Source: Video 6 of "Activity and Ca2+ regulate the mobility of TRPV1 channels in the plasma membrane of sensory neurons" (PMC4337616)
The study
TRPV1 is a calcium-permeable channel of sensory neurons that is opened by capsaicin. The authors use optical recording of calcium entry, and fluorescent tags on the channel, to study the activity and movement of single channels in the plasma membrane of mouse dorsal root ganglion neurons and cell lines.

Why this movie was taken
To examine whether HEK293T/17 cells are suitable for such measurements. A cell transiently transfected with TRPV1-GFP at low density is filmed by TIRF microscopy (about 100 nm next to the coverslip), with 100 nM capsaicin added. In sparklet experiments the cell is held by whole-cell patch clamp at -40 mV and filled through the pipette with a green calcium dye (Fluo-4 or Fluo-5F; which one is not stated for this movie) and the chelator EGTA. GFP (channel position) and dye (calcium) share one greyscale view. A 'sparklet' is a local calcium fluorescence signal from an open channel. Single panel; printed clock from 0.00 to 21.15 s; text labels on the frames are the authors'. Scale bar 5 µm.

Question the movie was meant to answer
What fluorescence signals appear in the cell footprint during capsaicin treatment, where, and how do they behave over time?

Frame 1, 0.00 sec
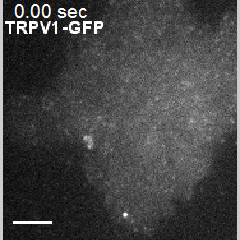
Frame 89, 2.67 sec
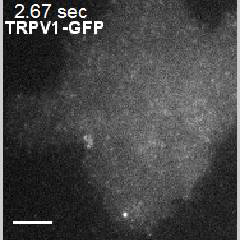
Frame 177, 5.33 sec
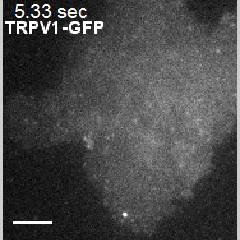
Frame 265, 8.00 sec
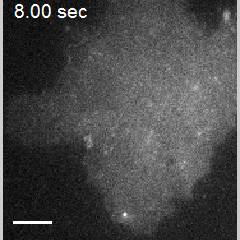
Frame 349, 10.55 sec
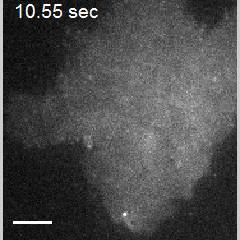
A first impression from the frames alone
A side-lobe TRPV1-GFP punctum or group of puncta may sit where a sparklet-like patch later appears. Seen: in the sampled views, one or a few small bright puncta recur in nearly the same part of the side lobe, clearest at 0.61, 1.82, 5.45, 6.06 and 6.67 s and fainter at 9.09 s. At about 15.1-16.9 s a broader, softer patch appears within roughly 1 µm of that place, clearest at 16.30 s, and blends in by 17.5 s. Inference: this could be a slow or confined TRPV1-GFP channel or small cluster that later opens, or an unrelated source nearby. It would qualify my earlier conclusion that no resolvable punctum marks an active site, because that conclusion rested on the main sites. It may be chance, since the lobe holds several puncta and identity is not proven between samples.

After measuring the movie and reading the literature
Early channel spots do not predict calcium patch
In one side lobe of one filmed cell, two tagged-channel spots sit near where a calcium patch later flickers on, but one had vanished and the other had dimmed seconds earlier, and they lie no closer to the patch than chance readily gives, so the film does not show that either one opened.

What cannot be tested comes first: no unbroken track joins punctum to patch, and channel and calcium share one colour. What could be tested, distance against chance, came out against a link.

Seen, in one side lobe of one cell: two compact GFP spots about 1 µm apart, P1 followed from 0.1 to 8.6 s and P2 from 0.1 to 4.1 s, each confined to about 0.1 µm; a third spot accounts for the view at about 9 s. Later a broad patch switches on at about 15.2 s, off at about 15.8 s, on from 16.1 to about 17.6 s, and is gone by 18.5 s; none of four control positions follows. That gating looks like a sparklet and unlike a footprint effect of the rising cell calcium, though its source is inferred.

Fitted without subtraction, the patch falls on P2, but the same fit finds GFP haze or puncta nearby before any patch exists. Fitted after subtraction, it lies about 0.46 µm from P2 (0.3-1.0 µm depending on the reference image) and 1.4 µm from P1. Between 10 and 23% of lobe positions are as close to a long-lived early punctum. P2 had vanished about 11 s earlier; P1 had dimmed, leaving a weak spot off the patch centre.

Across this cell, 1 of 13 transient patches has an early track within 0.5 µm; the median distance is 7.9 px against 7.7 px at random (p = 0.55), while injected patches placed on or near puncta are detected as associated (p <= 0.0003). Results that lean the other way: a looser first test (p = 0.006 and 0.02), one burst centre 2.4 px from P2 (0.05-0.09), one stricter setting (p = 0.084) and Video 10 (p = 0.053). I changed the method after the first test, so the null is not final.

This does not contradict the paper. At its mean mobility a channel would wander over 1 µm in 11 s, so a link needs a continuous track, which the authors show for one channel in Figure 5 and Videos 9 and 10. They note GFP was lost in background in videos such as this one.

Loose end: a dim spot about 0.2 µm from the patch centre, on and off from 10.4 to 15.3 s, may be a channel or weak early openings; it was noticed afterwards. A red-tagged channel with green dye would decide. The idea is already in the source paper; this instance adds little.

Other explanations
1) P2 stopped being visible (bleached or left) and the same channel or small cluster later opened: about 15%. For: 0.46 µm offset, P2 confined while seen. Against: 11 s with no visible spot, no better than chance. 2) A later dim source at about (46,114-116), seen on and off at 10.4-15.3 s about 0.2 µm from the patch centre, is the channel or its first weak openings: about 10%. For: detections within 2.5 px exceed almost all lobe positions (0.006 at 13-15 s, 0.049 at 10.3-12.3 s). Against: chosen after seeing the patch; SNR 4-7; GFP and dye share one colour; cell-wide puncta at 10-12.5 s show no association. 3) P1 opened: about 3%; 1.4 µm away and a weak spot stays at its place. 4) Footprint effect, or a TRPV1-independent calcium event: about 2%. The on-off-on course speaks against footprint; the paper calls the independent events brief and spiky, whereas this bright phase lasts over 1 s. That figure supplement was not opened as an image.

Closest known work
Nearest: PMC4337616 (opened; the source): GFP punctum and sparklet on one continuous track, the same idea with the proof this case lacks. Left as new: only this unproven instance. PMC8395219 (opened, passages): single TRPV1 molecules in HEK 293 become more immobile after capsaicin; no punctum-to-sparklet match in the passages read. PMC5686115 (opened, passages): calcium signals arise at a small immobile set of EGFP-IP3 receptor puncta; same question, different channel and membrane. PMC6685976 (opened, passages): mobile, widespread Piezo1 with localised flickers, tested against random positions; same logic, different channel. PMC6399350 (opened, passages): diffusing TRPV1 near Orai1-GCaMP3; different aim. PMC4357434, PMC12820997: abstract openings only.

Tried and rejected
Raw patch fit on P2 (0.00-0.01 of lobe positions as close): rejected, GFP haze pulls the fit. First cell-wide test, uniform null and loose detector: p = 0.006, 0.021, 0.296 by track length; it did not survive stricter detection, a tighter mask, dropping patches that peak at the window ends, and an edge-matched null. Because these changes were made after seeing the first result, the null is evidence and not proof. Short 0.3 s averages miss fast channels. The late dim spot was found after the fact and is not counted.

